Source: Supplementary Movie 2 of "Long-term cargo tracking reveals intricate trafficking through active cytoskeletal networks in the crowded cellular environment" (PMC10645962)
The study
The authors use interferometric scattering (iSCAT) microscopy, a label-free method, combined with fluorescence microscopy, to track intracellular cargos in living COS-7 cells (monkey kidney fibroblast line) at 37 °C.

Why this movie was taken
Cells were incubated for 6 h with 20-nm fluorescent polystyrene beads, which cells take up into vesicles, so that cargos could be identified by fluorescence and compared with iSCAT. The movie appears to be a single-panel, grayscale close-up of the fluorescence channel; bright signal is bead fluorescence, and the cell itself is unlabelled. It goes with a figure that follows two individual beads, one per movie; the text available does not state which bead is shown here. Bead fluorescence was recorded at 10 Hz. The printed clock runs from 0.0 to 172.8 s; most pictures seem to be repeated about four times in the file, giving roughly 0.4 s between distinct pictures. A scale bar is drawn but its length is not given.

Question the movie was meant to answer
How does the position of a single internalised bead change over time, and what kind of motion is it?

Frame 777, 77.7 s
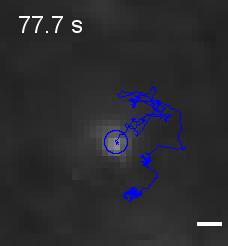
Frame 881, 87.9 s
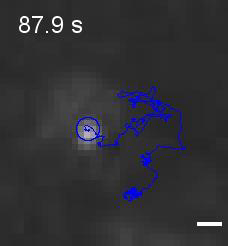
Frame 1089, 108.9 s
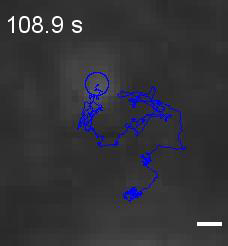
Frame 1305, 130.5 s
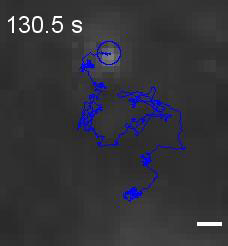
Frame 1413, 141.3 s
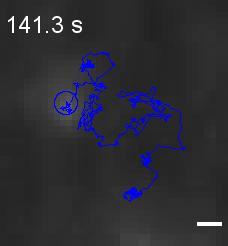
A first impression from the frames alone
The cargo often loses its compact signal while moving and regains it at stops, as if runs and holds lie at different depths. The compact core appears within about 0.3 s of the stop at 75.6 s. It dips as the cargo leaves at about 79 s, is missing during the loop at 133.2 s, is back at the next stop by 138.3 s, and nearly vanishes during the hop at 146.1–146.4 s before returning by 147.0 s. Motion blur at roughly one scale bar per second and a 10 Hz rate should smear the spot by only about a tenth of a scale bar, too little to remove the core. The vesicle may therefore change height when it leaves or joins a track. There are exceptions: the core is compact while moving at 130.5 s and weak while held at 141–143 s, so the link is only partial.

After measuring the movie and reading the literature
Frame averaging partly explains a moving bead's dimming
One fluorescent bead on a cell looks less sharp in most of its runs, but its movie seems to be averaged over about a second, which smears motion, and a nearly parked bead in another movie also sharpened abruptly, so different depths for runs and holds are not shown.

Tests that could not be run come first: calibrated depth, a fixed bead in the same frame, and the unaveraged 10-Hz stack. Without them neither depth nor any other cause is proved. What follows concerns one bead.

Two things are seen. A compact core appears abruptly at 75.6 s on a broad halo that hardly changes. From then to 150 s, 11 of 14 run events are less compact than the median hold, though only 4 of 14 truly lose the core and 3 keep it strong. The run/hold ratio is 0.68 (0.48-0.94), and rho with 0.6-s speed is -0.35. It is not a rule: before 75 s holds and fast runs alike lack the core, and 4 of 13 core losses fall in slow periods.

The depth reading is not supported. It dismissed motion blur by assuming 0.1-s pictures. Movie 11's fluorescence decorrelates like a ten-frame average. The main movie decorrelates by about 0.9 s and its dark flash fills four pictures, so a window near one second is inferred. A constant spot moved along the track with that window gives rho -0.50; shorter windows give no negative link. In Movie 11 a moving cargo streaks, with width rising and amplitude falling with speed, although it also fades.

A core can also appear without a stop. One nearly parked bead in Movie 13 switches from broad to compact over a second, within about a pixel. Finally, the authors describe this bead as Brownian, on the membrane and invisible to iSCAT, with MSD slope near 1 (I find 1.05), although its displacements are heavier-tailed than simple diffusion.

Evidence against my reading: simulated blur is too weak (0.82-0.90 against 0.70, and far less flicker). After correcting for it the frame-level link persists (rho -0.27, p<0.001), though by events the ratio, 0.76, has an interval reaching 1.08. In 76-99 s the link extends to 1.8-s speed, and Movie 3's averaging window is shorter. Halo-only tracking keeps the link. A residual real effect is possible; its cause is untested.

Fig. 1, Supplementary Fig. 2 and the text passages read do not report it. The nearest opened paper, PMC5482975, measured height changes of endolysosomes at microtubule switches with calibrated 3D tracking. Nothing new is established here: a local correlation, partly of the kind averaging creates, plus an onset probably due to focus or brightness.

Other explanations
The first and second below can coexist with blur.
A. Depth change tied to leaving or joining a track (reader), about 10%. For: run dips exceed simulated blur; residual rho -0.27. Against: supplement says Brownian bead on the membrane, undetected by iSCAT; no core difference before 75 s; 4 of 13 losses during slow periods; a near-parked bead also switches.
B. Axial wander or focus change not tied to motion, about 55% as cause of onset and flicker. For: width roughly halves while flux within 44 px rises only about 5% (83.5k to 87.4k). Against: the halo should shrink and does not; no reference bead in the frame.
C. Brightness change or second emitter, about 20%. For: core seems added to a stable halo; flux within 44 px is 86k in high-core and 70k in low-core frames. Against: uniform brightening would not narrow the spot; gain is not fixed.
D. Compression alone, about 5%. Simulated JPEG of a constant spot: SD 2.6-3.6 against 16.6, and no negative link. Inter-frame coding was not simulated and could mimic averaging in the main movie.
E. Localisation jitter when the core is weak, minor (about 10%). Jitter versus compactness -0.15, p=0.09. Against: halo-only tracking still gives -0.22, p=0.006.

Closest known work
Nearest: PMC5482975 (opened, passages). Calibrated 3D tracking of endolysosomes on imaged microtubules; z changed in 6 of 10 microtubule switches, with a 75-nm drop in one example. Same: height changes proposed around pauses and switches. Different: calibrated z and known tracks; here one bead, no z and no imaged track. PMC9035719 (opened, passages): 3D tracking of 100-nm endocytic particles; long-time transport is quasi-2D, lateral velocity about five times axial. Same: internalised beads and axial motion; different: calibrated z. PMC12937800 and PMC5418599 (not opened, abstracts): active pauses; motion blur and defocus as localisation errors. Left as new: nothing established; only an unexplained residual in one bead.

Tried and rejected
Strict colour mask left no core pixels; replaced. Compression alone rejected by JPEG simulation. Background fine detail as a quality proxy: -0.12 overall but +0.63 at 76-98 s, so shared gain or codec detail is possible there. Matching Movie 1 to Movie 2 in time to borrow fixed beads failed (best r 0.21). Halo-only tracking did not remove the link. Before 75 s a weak link of the same sign was not significant (-0.25, p=0.06). Movie 13 uses a saturating colour table, so only timing, position and width were used. Movie 11's bead also fades, so its strong correlations are not pure blur. Simple homogeneous Brownian motion does not fit either: excess kurtosis 2.3-2.4. Could not be run: calibrated z, a reference bead in the frame, or the raw unaveraged 10-Hz stack.

